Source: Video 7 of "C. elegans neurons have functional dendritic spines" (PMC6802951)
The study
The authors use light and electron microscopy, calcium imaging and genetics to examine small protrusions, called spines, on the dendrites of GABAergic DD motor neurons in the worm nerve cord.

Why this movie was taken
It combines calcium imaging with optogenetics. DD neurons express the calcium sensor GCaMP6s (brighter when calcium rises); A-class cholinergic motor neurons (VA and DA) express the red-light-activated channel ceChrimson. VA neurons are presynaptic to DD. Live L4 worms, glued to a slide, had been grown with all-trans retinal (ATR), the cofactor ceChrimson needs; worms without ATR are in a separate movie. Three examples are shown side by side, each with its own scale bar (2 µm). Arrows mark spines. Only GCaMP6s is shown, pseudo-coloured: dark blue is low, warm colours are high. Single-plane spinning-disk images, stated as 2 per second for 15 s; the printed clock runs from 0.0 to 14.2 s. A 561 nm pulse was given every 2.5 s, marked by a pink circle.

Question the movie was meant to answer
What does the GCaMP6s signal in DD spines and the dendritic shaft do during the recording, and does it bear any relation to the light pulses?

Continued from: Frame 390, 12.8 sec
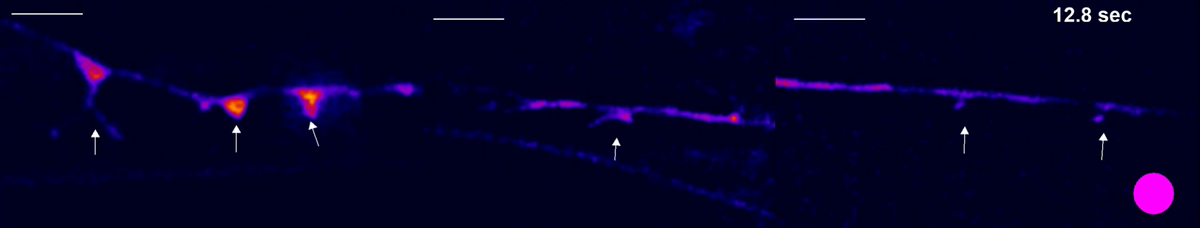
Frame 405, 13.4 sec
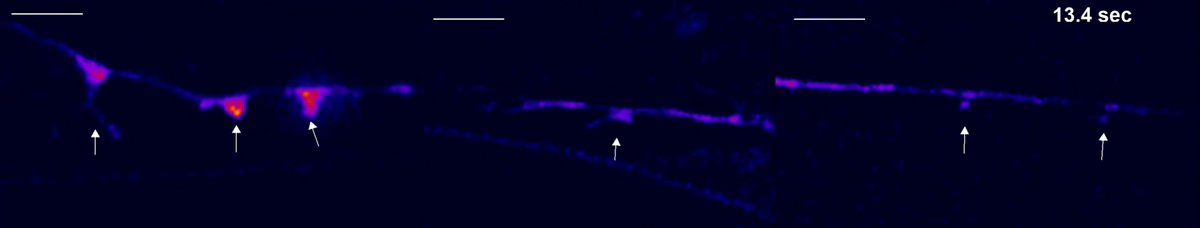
The DD dendrites lose GCaMP6s signal within about 0.6 s of a marked pulse for the sixth time. In the first example, all three spines now lose almost the same share, a little over a fifth, although the second and third started brighter and so keep bright cores. The larger loss in the first spine after the fourth and fifth pulses therefore does not repeat, which weakens the idea that the spines differ in how fast they clear calcium. The dendrite beyond the third spine loses more, about two-fifths.

In the second, the distant shaft spot loses most of its sharp gain while the marked spine dims by about a fifth. The body surface nearby loses only about 15%, so a brief local calcium rise explains the distant spot better than uniform light loss.

In the third, the far head and its adjacent shaft dim together, as after the fourth and fifth pulses, suggesting that they share calcium or a common input. The nearer head holds its signal beside a fading shaft, but both heads shift slightly, so focus could contribute.

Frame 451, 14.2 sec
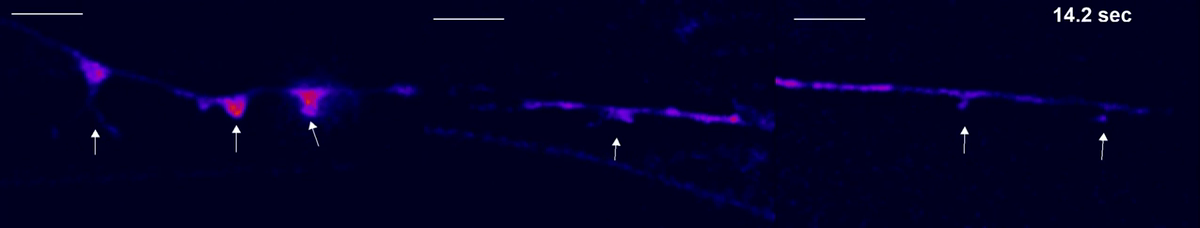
The DD dendrites end the recording settling, with no further pulse marked and no calcium rise shared by all three examples. In the first example, all three spines end about a sixth dimmer: the first and second hold their signal until 14.0 s and then drop together, while the third fades more steadily. This slow tail fits clearance or sensor decay, yet the second and third spines remain far brighter than at the start, so they have not returned to rest.

The second dendrite is nearly steady at its spine, while shaft spots beyond it brighten by about a quarter. In the third, the brightest stretch is constant, the nearer head dips and recovers, and the far head brightens briefly and then persists apart from its shaft, so focus still limits what it can tell us.

Overall, calcium rose in spines and shaft with all six marked pulses in the first example, but less consistently in the others. Spines in the companion no-ATR worms also brighten at most pulses and dim afterwards, typically by less. VA-to-DD transmission is therefore supported by the larger and longer-lasting rises, chiefly in the first example, rather than by pulse timing alone.

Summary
DD motor neurons take cholinergic input on ventral dendrites, partly at spines facing VA neurons. ceChrimson drives VA and DA, so a light-linked calcium rise in DD must be relayed, probably by acetylcholine from VA opening cation channels on DD. The second dendrite began with bright GCaMP6s and dimmed through the first pulse, so its early signal probably included calcium raised beforehand. Marked pulses came at 1.1, 3.4, 5.8, 8.1, 10.5 and 12.8 s. In the first example, spine calcium rose at every pulse, typically by about three-quarters, with smaller absolute shaft gains; the second and third spines became strong participants from 8.1 s, when dendrite beyond them also lit up. The third example responded in shaft and spines, most at 3.4 s, and the second weakly and patchily. Signal fell within about 0.6 s of most pulses, then usually declined more slowly. This is compatible with clearance at the rate reported for worm GABA neurons (time constant about 1.1 s, PMC6057746), but the body surface and no-ATR spines dim in the same step. Some rises, as at 7.2 and 11.9 s, occurred without a marked pulse.

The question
Partly answered. GCaMP6s rises and falls repeatedly in DD spines and, usually less strongly in the first example, in the shaft. The rises coincide with light pulses: all six in the first example, most in the third (3.4 s is clearest), and inconsistently in the second (best at 5.8 s). However, in the companion no-ATR worms, spines in two of three examples also brighten at most later pulses, with a median gain over all eight spines of about 28% from the second pulse on and a few doublings; the third changes by under 20%. The body surface here brightens too. A nonspecific pulse-frame gain, perhaps stray light or sensor recovery during the imaging gap, is therefore part of the signal. Three things go beyond it and support VA-to-DD transmission: the first-pulse rises in the first and third examples, when no no-ATR spine gained more than 10%; the larger later rises in the first example; and signal that outlasts the pulse, as in the first example's second spine at 8.1 s and the third's shaft at 3.4 s. The second example mostly stays within the no-ATR range. Gaps of about one second before marked frames still hide onsets.

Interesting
1. The first dendrite's second and third spines end about 2.5 to 4.5 times brighter (14.2 s) than they began (0.0 s), the first about twofold, and dendrite beyond the third spine appears from 8.1 s. Calcium may accumulate, or synapses may facilitate. High confidence in the change, low in the cause: the first spine's stalk fades meanwhile, as a slow tilt through focus would also produce. Test with volume imaging, a calcium-insensitive reference and varied pulse intervals.

2. The third dendrite's brightest signal is in shaft away from marked spines; it doubles at 3.4 s and then fades over more than a second, and rises again by about half at 10.5 s. Calcium may enter through voltage-gated channels or shaft synapses. Moderate confidence in the 3.4 s rise, low in the route. Test with calcium-channel mutants and by mapping receptors there.

3. The second dendrite's response moves from its spine (5.8 s) to shaft on both sides of it (12.8 s). Transmitter release may vary between contacts. Low confidence, since tilt could mimic this and most of its gains are no larger than in no-ATR worms. Test with many repeats, faster imaging and a presynaptic release reporter.

